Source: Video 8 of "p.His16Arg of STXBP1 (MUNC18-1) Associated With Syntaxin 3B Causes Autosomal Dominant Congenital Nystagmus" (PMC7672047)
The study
The authors examine an STXBP1 variant, p.His16Arg, found in a family with congenital nystagmus. MUNC18-1 acts in neurotransmitter release; its C. elegans homolog is UNC-18. They compare the locomotion of wild-type worms, unc-18(e81) mutants, and e81 mutants carrying worm unc-18 or human MUNC18-1 transgenes.

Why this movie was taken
It is one of six recordings (S8-S13) of individual worms, one strain each. By the order listed in the text, this is N2, the wild-type reference; the file itself carries no strain label. A young adult was placed on a nematode growth medium plate with an OP50 E. coli lawn, left 10-15 min to adapt, then filmed for about 1 min through a stereomicroscope. Single panel, greyscale transmitted light, no fluorescent marker. No clock or scale bar is printed. The file has 600 frames.

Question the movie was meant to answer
How does a worm of this strain move on the plate over one minute (path, speed, posture and direction)?

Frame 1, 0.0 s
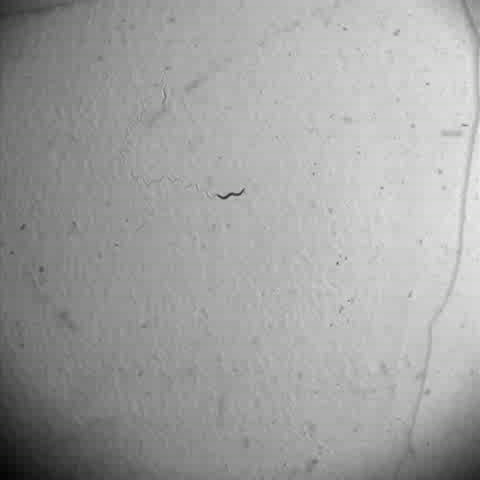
A young adult *C. elegans*, probably wild-type N2 from the listing order, lies on its side on agar seeded with bacteria; the curved line across the plate may be the lawn's edge. Known work explains how it crawls: cholinergic motor neurons contract body-wall muscle on one side while GABAergic neurons relax the opposite side, and proprioceptive coupling passes each bend along the body. Command interneurons select forward or backward travel, which sends the wave tailward or headward. Every step needs transmitter release, and UNC-18, the worm MUNC18-1, binds syntaxin and helps assemble the SNARE complexes that fuse synaptic vesicles. Strong unc-18 mutants are therefore nearly paralysed, so this worm's path, speed, posture and reversals set the reference for the mutant and rescued strains.

Here the body holds shallow alternating dorsal and ventral bends, a little over one wave, with no coil or rigid straightening, so muscle tone looks coordinated. A scalloped groove meets one end of the worm and runs back across the lawn, probably its own track, which would mean it has recently crawled with repeated, regular bends. If it was moving forward, the head is the end away from the groove. One still frame cannot show its present speed or direction.

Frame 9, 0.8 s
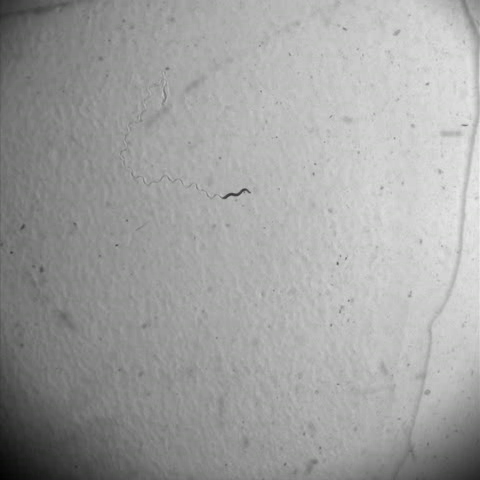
The worm is crawling forward, which confirms that the head is the end away from the groove. In about 0.8 s it advances roughly a fifth of a body length, with no visible pause or reversal. The head starts angled to one side, then swings to the other, adding a new bend at the front. The bends behind stay nearly fixed on the agar while the body slides through them, so the tail now lies where the rear bend was. The wave is therefore travelling tailward along the body at about the speed the worm advances, with little slip.

This fits forward command interneurons (AVB, PVC) driving B-type motor neurons, with each segment's bend triggering the next, though the movie shows only the posture. Such smooth alternation suggests that acetylcholine and GABA release is keeping pace. The scalloped groove now continues directly behind the tail, supporting its reading as the worm's own track; its older parts look sharper only because video compression eased.

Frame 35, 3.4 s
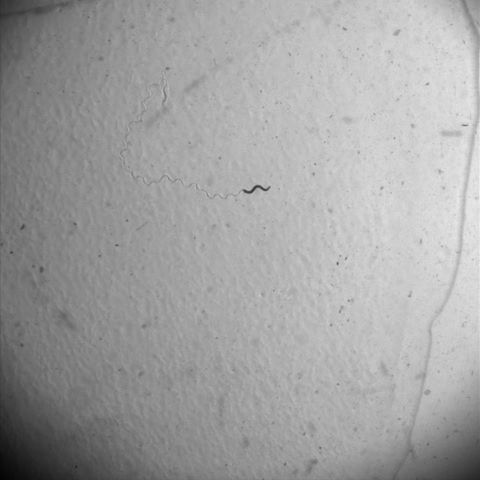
The worm keeps crawling forward without a visible pause or reversal, covering roughly three-quarters of a body length in 2.6 s, or about 0.3 body lengths per second. Its tail advances by nearly equal steps throughout, so propulsion is steady. The head swings from one side to the other, with its sharpest bend near 1.7 s, returns by about 3.0 s and then starts back again. That makes one dorsoventral cycle in roughly 2 s.

Each head swing seeds a bend that the body then follows: the tail now lies about where the front bend was at 0.8 s, and the fresh groove behind it repeats the same scallops. The worm advances about one bend wavelength per cycle, supporting low slip. Head motor circuits probably set this rhythm, and proprioceptive B-type motor neurons relay it tailward.

The bends are now somewhat deeper, within normal gait variation. Sustained rhythmic crawling suggests that vesicle release at the neuromuscular junctions keeps up over repeated contractions, but release itself is not visible here.

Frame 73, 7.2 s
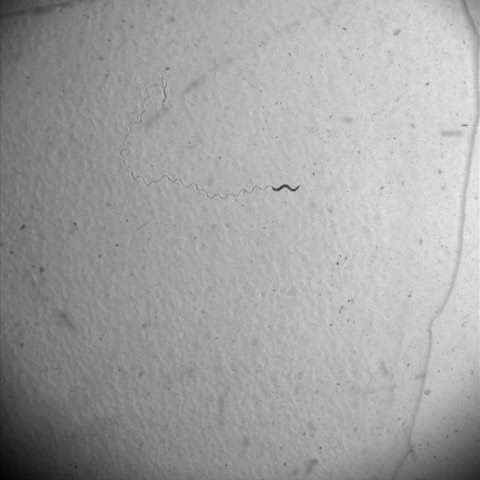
The worm is in a sustained forward run, adding almost another full body length in 3.8 s, about 0.25 body lengths per second, with no visible pause or reversal. Its head completes two dorsoventral cycles, returning to nearly the same posture at about 5.3 and 7.2 s, so the period holds near 1.9 s. Each cycle carries the body forward by slightly less than one bend wavelength, confirming low slip.

The path is now nearly straight, meaning dorsal and ventral bends balance; a persistent bias to one side would curve it, as the older groove curves. That groove's sharp fold far behind may record an earlier reorientation, which was not filmed.

On food, worms in other studies alternate between slow, frequently turning dwelling and fast, straighter roaming. This stretch resembles roaming, probably with AVB-driven forward activity dominating reversal-promoting AVA, though a few seconds cannot establish the state.

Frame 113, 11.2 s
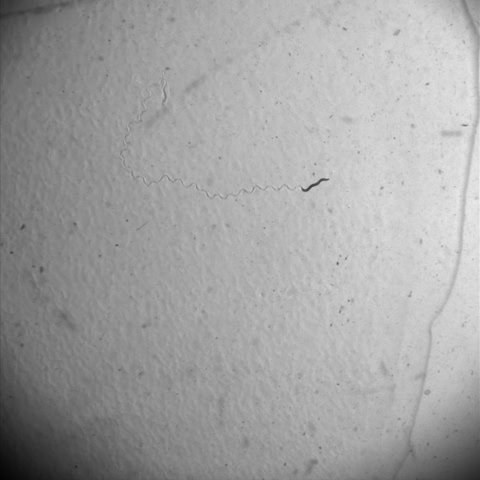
The worm steers without stopping: it keeps crawling forward, by about one body length in 4 s (roughly 0.24 body lengths per second), but veers gently to one side. Its head makes a strong bend toward that side at about 9.2 s, then swings back only weakly, so the front of the body straightens along a heading some 25-30 degrees from the old one. The deep bend stays nearly fixed on the agar while the body slides through it, reaching the tail by 11.2 s. The turn is thus set at the head and passed tailward with little slip.

Unequal dorsal and ventral head bending is enough to curve the path. In other studies, SMB and SMD head motor neurons shape such steering, probably here too; which side is dorsal, and whether a cue or spontaneous activity caused the turn, cannot be seen. The worm makes no reversal or omega turn, so its forward command state apparently persists while bend amplitude is adjusted.

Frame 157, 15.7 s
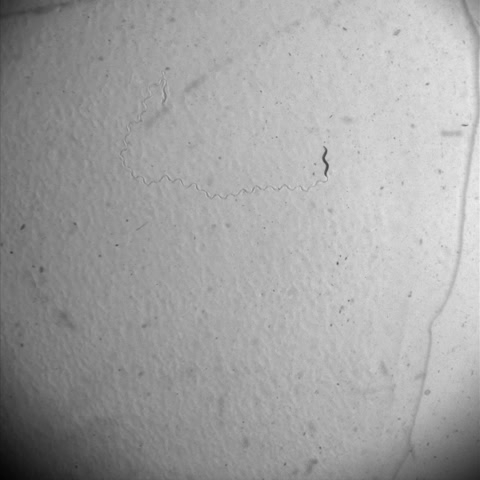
The worm makes a much sharper turn while still crawling forward, swinging about 70 degrees to the same side as the earlier veer, so the two together bring its heading nearly perpendicular to its former run. The turn starts at the head by 11.9 s and deepens by 12.7 s. The bend then stays nearly fixed on the agar as the body threads through it, leaving the tail by about 14.9 s, when ordinary alternating bends already fill the body along the new heading.

The worm advances about one body length in 4.5 s (roughly 0.22 per second), only slightly slower than before. It shows no reversal and its head never folds back toward its tail, so this is not a full omega turn. Probably SMD-type head motor neurons briefly strengthened contraction on one side, while the forward circuit relayed that bend tailward. The possible lawn edge is still several body lengths away, so contact with it did not trigger the turn; a chemical cue or spontaneous activity remains possible.

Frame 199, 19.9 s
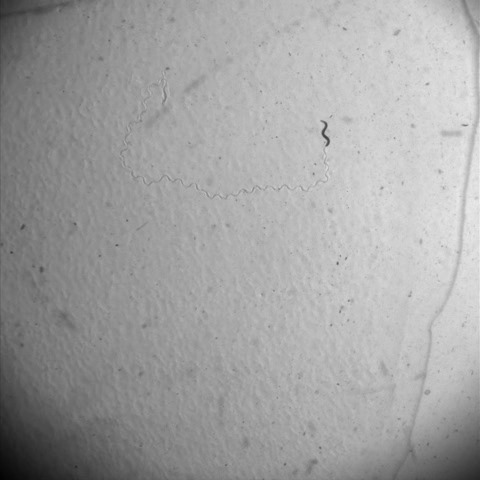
The worm settles into a new straight forward run, so the sharp turn was a lasting change of course rather than a brief swerve. It holds this heading, nearly perpendicular to its earlier path, for about another body length in 4.2 s, with no visible pause or reversal. Its head swings evenly to both sides again, about two cycles with a period near 2 s. The turning bias has therefore ended while the locomotor rhythm is essentially unchanged.

The bends deepen from about 17.8 s, starting at the front and filling the body by 19.9 s, so the animal shortens end to end. It also picks up pace, from about 0.21 body lengths per second at 15-17 s to about 0.26 afterwards, close to its early speed. Since the head rhythm does not quicken, each cycle now carries the body farther. Stronger dorsoventral head contraction relayed tailward would explain both the deeper wave and the longer step, probably ordinary variation in head motor output; a local change in the bacterial surface could contribute. The groove preserves the corner and continues in line with the tail, again indicating little slip.

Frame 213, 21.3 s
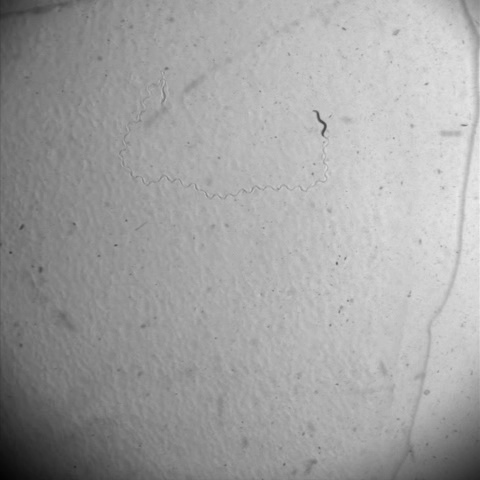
The worm keeps crawling forward but begins to steer again, toward the same side as its earlier turns. It advances roughly 0.3 body lengths in 1.4 s (about 0.2 per second), with no visible pause or reversal. The head starts bent toward that side, unbends only to about straight ahead around 20.6-20.8 s, and bends back the same way by 21.3 s. With so weak an opposing swing, the front of the body now slants away from the straight run behind it.

The deep bends of 19.9 s do not persist at the front: the new anterior segment is straighter, while the older bend stays nearly fixed on the agar as the body slides through it. Bend amplitude is thus being adjusted cycle by cycle from the head, probably by uneven dorsal and ventral drive from SMD- or SMB-type neurons, while forward drive continues. Less than one full cycle has passed, so a lasting course change is not yet established.

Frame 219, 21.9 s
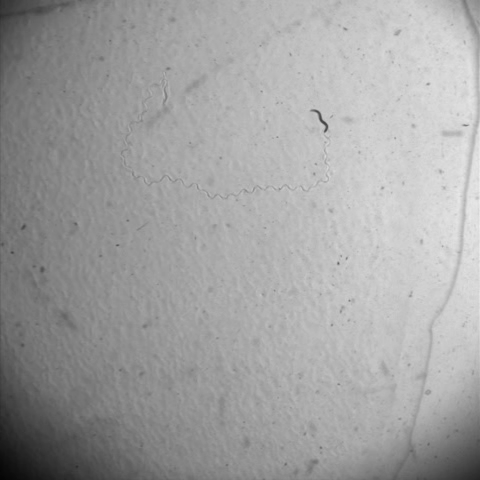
The worm commits further to the turn while still crawling forward: its head keeps bending toward the same side as before, and by 21.9 s its tip points nearly at right angles to the straight run behind it. The bend deepens smoothly at the front, with no opposing swing yet. Meanwhile the tail draws along the existing groove by about 0.15 body lengths in 0.6 s (roughly 0.2 per second, after allowing for a slight shift of the whole field), so steering costs little or no speed.

This strengthens the earlier reading of renewed steering and resembles the start of the sharp turn near 12 s. Probably SMD-type head neurons are prolonging contraction on one side while forward drive to the body continues. The head does not fold back to the tail, and no reversal precedes the bend, so this is not an omega turn so far. Whether the heading changes lastingly depends on how strongly the next head swing opposes this one.

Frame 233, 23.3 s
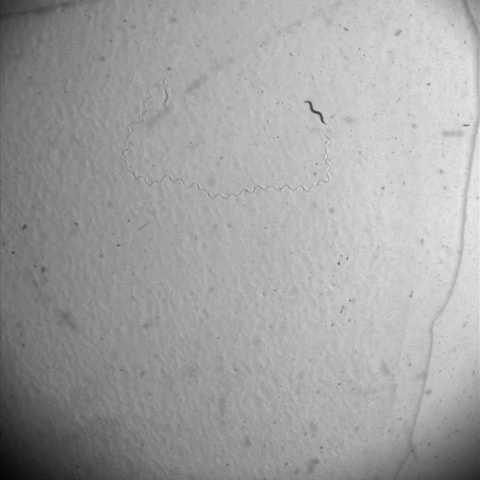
The worm completes the turn while still crawling forward, now along a new diagonal course. Around 22.4-22.8 s its head swings back against the turn, but only far enough to point roughly along the old run. By 23.3 s the tip has bent again toward the turning side. This incomplete opposing swing leaves the body axis about 40 degrees off the previous heading, answering the question left at 21.9 s: the head bend produced a moderate course change, milder than the sharp turn near 12 s.

The tail leaves the older groove in small, nearly even steps, about 0.3 body lengths in 1.4 s (roughly 0.2 per second), without a pause or reversal. The earlier front bend stays nearly in place on the agar as the body slides through it, so ordinary alternating bends fill the new axis. Probably SMD- or SMB-type neurons bias each head swing, while proprioceptive B-type neurons relay the result tailward. Repeated turns to one side suggest a lasting bias, though its cause is not visible.

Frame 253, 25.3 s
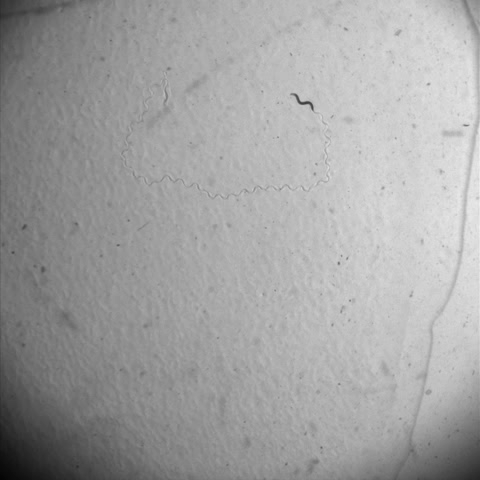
The worm carries its turn a little further while crawling forward, but its head swings have become more even. The head bends to the turning side until about 24.0 s, makes a clear opposing swing by 24.6 s and returns to nearly its starting posture by 25.3 s. That is one dorsoventral cycle in about 2 s, during which the body advances roughly half its length (about 0.25 per second) without a visible pause or reversal. At this matched phase, the body axis lies about 15 degrees farther toward the turning side, so bias remains but is weaker than at 21.9 s.

The bends also deepen as they pass tailward, probably because stronger alternating head drive is relayed by B-type motor neurons. The older groove curves the same way as the filmed turns, and together they form an open loop. The one-sided bias therefore probably predates the recording; it could reflect intrinsic dorsoventral asymmetry or a sensory cue.

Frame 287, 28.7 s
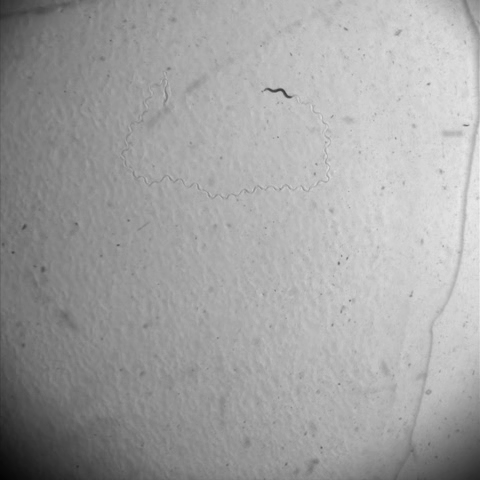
The worm continues forward and curves a little further to the same side, so it now travels roughly opposite to its early run. It achieves this reversal of course without crawling backward: a series of forward turns has added up to more than 150 degrees. It covers just under one body length in 3.4 s (about 0.26 per second) without a visible pause, and its heading swings gradually by about 20 degrees, some 5-6 degrees each second, with no single sharp bend.

The head bends to the turning side near 25.7 s, makes a clear opposing swing around 26.5 s and bends back by 27.6 s, keeping the period near 1.9 s. The next opposing swing, at about 28.3 s, barely passes straight ahead, which keeps the curve going. By 28.7 s the front bends are shallower while deeper ones remain behind, so the next low-amplitude section is probably entering at the head and will be relayed tailward.

The weak residual bias fits slightly unequal dorsal and ventral head drive, perhaps from SMB or SMD neurons. The path now points toward the oldest groove, several body lengths ahead, but whether the worm is responding to any cue there is unknown.

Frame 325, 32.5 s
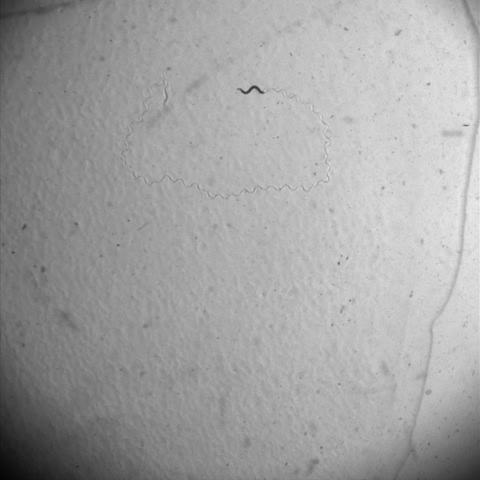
The worm settles onto a nearly straight course while still crawling forward, so its turning bias has almost faded. It covers a little under one body length in 3.8 s (about 0.22 per second) without a visible pause or reversal, and its axis moves only about 10 degrees farther toward the earlier turning side. The head bends to that side near 29.3 s, swings fully the other way by 30.6 s, returns by 31.2-31.9 s and starts back at 32.5 s. One cycle therefore takes about 2.2-2.5 s, perhaps slightly slower than before.

The relay expected at 28.7 s appears: the shallow section passes tailward by 30.6-31.2 s and leaves a flatter stretch of groove, while deeper bends form at the head and fill the body by 31.9 s. Wave amplitude is thus set mainly at the head and handed along, probably by proprioceptive B-type neurons. Such orderly propagation suggests that neuromuscular transmission remains effective half a minute into continuous crawling.

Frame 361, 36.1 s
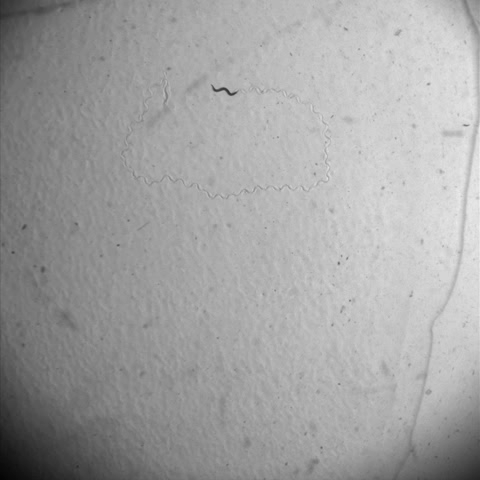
The worm continues its nearly straight forward run, but its head swings no longer favour the earlier turning side. It covers a little under one body length in 3.6 s (about 0.24 per second), with no visible pause or reversal. The head bends toward the old turning side by 33.1-33.7 s, crosses to the opposite side by 34.3-34.9 s, returns only weakly at 35.5 s and bends distinctly away by 36.1 s. One cycle takes about 2 s, so the slower rhythm suggested at 32.5 s did not persist.

The weak return swing leaves the front of the body angled slightly away from the earlier turns. Probably the dorsoventral balance of SMD- or SMB-type head drive has shifted, while forward drive and B-type relay continue. This could start a counter-turn, but one uneven cycle does not establish one. The worm's oldest groove is now less than two body lengths ahead, and no response to it is evident.

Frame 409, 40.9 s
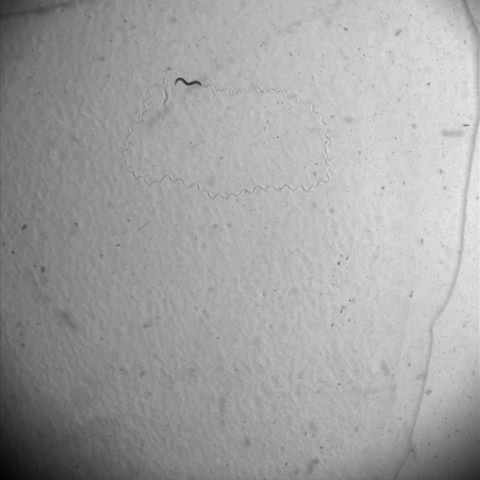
The worm's counter-veer proves mild and short, only partly bearing out the bias suggested at 36.1 s. Its course tilts a few degrees more and is farthest from the earlier turning side at about 37-38 s, some 15 degrees off its course at 33 s and far less than the turns that built the loop. By 40.9 s it has already swung back by about 10-15 degrees. The worm keeps crawling forward throughout, covering about 1.2 body lengths in 4.8 s (roughly 0.26 per second), with no visible pause or reversal. The head alternates sides evenly, pointing away from the old turning side near 36.1, 38.1 and 39.8 s, two cycles of about 1.9 s.

By 40.9 s the head bends strongly back toward the old turning side, so the brief opposite bias has faded and may be reversing. Intermittent asymmetry in SMD or SMB output could produce this while the forward circuit continues unchanged. The head is now within about a third of a body length of its oldest groove. This bend could begin a response to the groove's relief or chemical traces, but an ordinary head swing would look the same so far.

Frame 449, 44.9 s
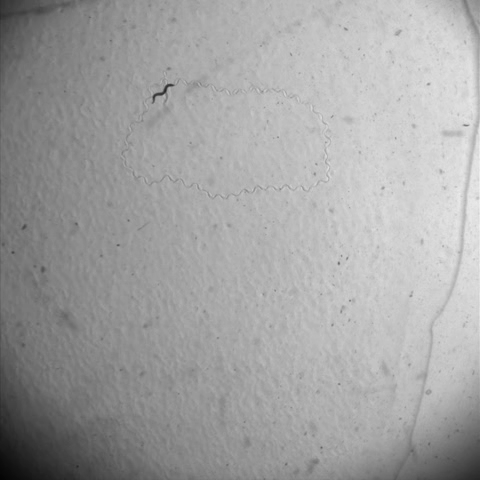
The worm turns back toward its original turning side while still crawling forward, so the counter-veer noted at 40.9 s was brief. It covers about one body length in 4 s (roughly 0.24 per second), and its axis swings about 40 degrees. The head bends to the turning side at 40.9 s, swings only part of the way back at 41.6-42.2 s, bends sharply again by 42.9 s, swings away by 43.6 s and returns by 44.9 s. The period stays near 2 s, so again probably only the dorsoventral balance of SMD- or SMB-type drive changed.

The head reaches the oldest groove near 42.2 s, briefly lines up with it at 42.9 s, then crosses without a visible pause or reversal. Because the turn began before contact, the groove's relief probably did not start it, though touch could have strengthened the second bend. The forward run persists across this obstacle, and the worm now heads toward an older limb of its track, nearly closing the loop.

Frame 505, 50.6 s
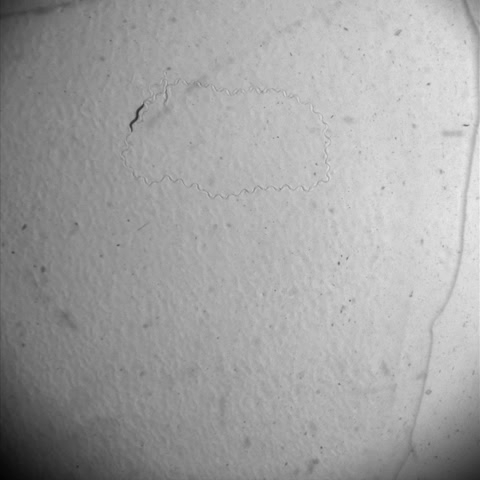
The worm closes its loop: still crawling forward, it meets the older limb of its own track and now travels close beside it in the direction it first took. It covers about 1.2 body lengths in 5.7 s (roughly 0.2 per second) with no visible pause or reversal. Its axis swings about 25 degrees toward the usual turning side. The head swings well away from that side at 45.8 s and hooks back strongly by 47.0 s; its next opposing swings, at 47.8 and 49.5 s, scarcely pass straight ahead, and these uneven swings bring the body round.

By 49.7-50.6 s the bends are shallower, the body is straighter and the pace dips slightly. Most of the body now lies about one body width outside the old groove and does not repeat its scallops, while the head has just come onto the line. Weaker head drive relayed tailward could explain the shallow, slower wave. The groove's relief or surface film might also guide the head, or touch and chemical traces might bias steering. The recurring turning bias alone could have brought the worm here, so only continued tracking of the groove would favour guidance.

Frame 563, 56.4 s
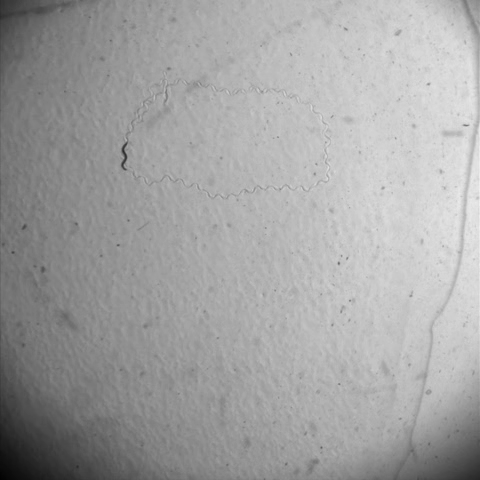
The worm follows the general course of its own track without retracing it bend for bend: it crawls forward along the older groove in the direction it first took, and by 56.4 s its head is where that groove starts to curve away. It covers about 1.4 body lengths in 5.8 s (roughly 0.24 per second) without a visible pause or reversal, and its axis swings about 20-25 degrees toward the usual turning side. Its head is on the turning side at about 52.6, 54.5 and 56.5 s and on the other between, so the rhythm still fits a 2 s period.

The straighter posture of 50.6 s was temporary; deeper bends form at the front and fill the body, probably because stronger alternating head drive is again relayed tailward. Behind the tail, the new groove weaves across the old one. The two merge for a short stretch, where roughly one bend coincides, but elsewhere their scallops are out of step, as are the bends of the body over the groove at 55-56 s. The worm therefore keeps its own rhythm, which argues against the groove holding the body mechanically. Looser guidance by touch or chemical traces at the head remains possible, although the worm's habitual turning bias would carry it along a similar curve.

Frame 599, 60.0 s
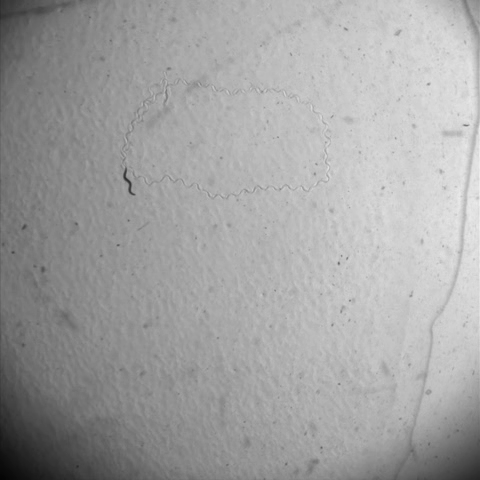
The worm leaves its old track: still crawling forward, it passes the place where the groove curves away toward the usual turning side and cuts a new line beyond it. Lasting guidance by the groove now looks weaker still, and the shared course may owe much to the worm's turning bias, though brief guidance remains possible. The worm covers a little over 0.8 body lengths in 3.6 s (roughly 0.23 per second) without a visible pause or reversal.

The head bends to the turning side at 56.5, 58.4 and 60.0 s, but between these swings it passes only a little beyond straight ahead. This uneven alternation turns the path about 15 degrees to the usual side, probably through mildly biased SMD- or SMB-type drive, but the groove turns more tightly there.

Over the minute, the worm sustains forward crawling at roughly 0.2-0.3 body lengths per second with a near-2 s rhythm. Its steering changes while propulsion persists, consistent with effective neuromuscular transmission and a useful reference for the other strains.

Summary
The worm crawls by passing alternating dorsal and ventral bends from head to tail. In other work, cholinergic motor neurons contract one side while GABAergic neurons relax the other, proprioceptive coupling relays each bend, and UNC-18 supports the vesicle fusion behind that signalling. Here the worm makes one forward run for the whole minute, with a head-swing cycle of about 1.9 s. Bends stay nearly fixed on the agar as the body threads through them, so slip is low.

Steering comes from uneven head swings. The worm runs nearly straight until about 8 s, veers at 9-11 s, turns sharply at 12-15 s, then turns again at 20-25 s and more gently to 29 s. By then it travels roughly opposite to its early course, without backing up. It is nearly straight at about 30-34 s, makes a brief, mild counter-veer that peaks at 37-38 s, and turns back to cross its old track at 42-43 s. It meets the older limb at 46-48 s, runs beside and then across it until about 57 s, and leaves it by 60.0 s.

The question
The worm moves forward continuously, covering roughly 14-15 body lengths at about 0.2-0.3 body lengths per second, yet ends only about three and a half from its start because its path loops. Its posture is sinusoidal, typically about one and a half waves, with no coil, rigidity or pause. Its rate, about 31 head-swing cycles per minute, resembles the roughly 30 body bends per minute reported for N2 on unseeded agar [PMC8614121]. No reversal or omega turn is evident, and nearly all turning, about 270 degrees net, is to one side.

For this individual the answer is clear: the track at 15.7, 23.3, 40.9 and 60.0 s shows the path, and closely spaced frames at 0.0-7.2 s show the gait and direction. It is partial for the strain, because this is one unlabelled worm. Without a scale bar, absolute speed is unknown. The movie alone cannot show a variant effect or measure transmitter release.

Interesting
1. The worm turns repeatedly to one side, and its pre-recording track curves the same way. This may reflect dorsoventral asymmetry in head motor drive, or a sensory cue. In other work, removing the SMDD neurons makes worms circle ventrally [PMC6010301], so such asymmetry can be enough. The bias is clear, its cause unknown. Tests: score many worms with the vulval side identified, on uniform lawns, and silence SMD or SMB neurons.

2. Turning and pace vary partly separately. The head rhythm stays near 1.9 s apart from a few short or long cycles, and the turns at 21-25 and 41-43 s cost little speed. The worm slows by about a fifth mainly when its bends are shallow, at 10-17 s and 49-51 s, so wave depth may set step length while dorsoventral balance sets direction. Confidence is moderate, because the sharp turn falls within the first slow stretch and this is one worm. Tests: track curvature and speed in many worms while imaging calcium in SMD and B-type neurons, and ask whether unc-18 and rescued strains keep this separation.

3. The worm crosses its old groove without reversing, keeps close to it for about ten seconds, then leaves. Its bends mostly do not match the old scallops, so the groove does not appear to hold the body mechanically. Touch or chemical traces at the head may guide it loosely, but turning bias could explain the shared course. Confidence in guidance is low. Tests: compare artificial grooves, another worm's track and smooth lawn, using wild-type and touch-defective mec-4 worms.

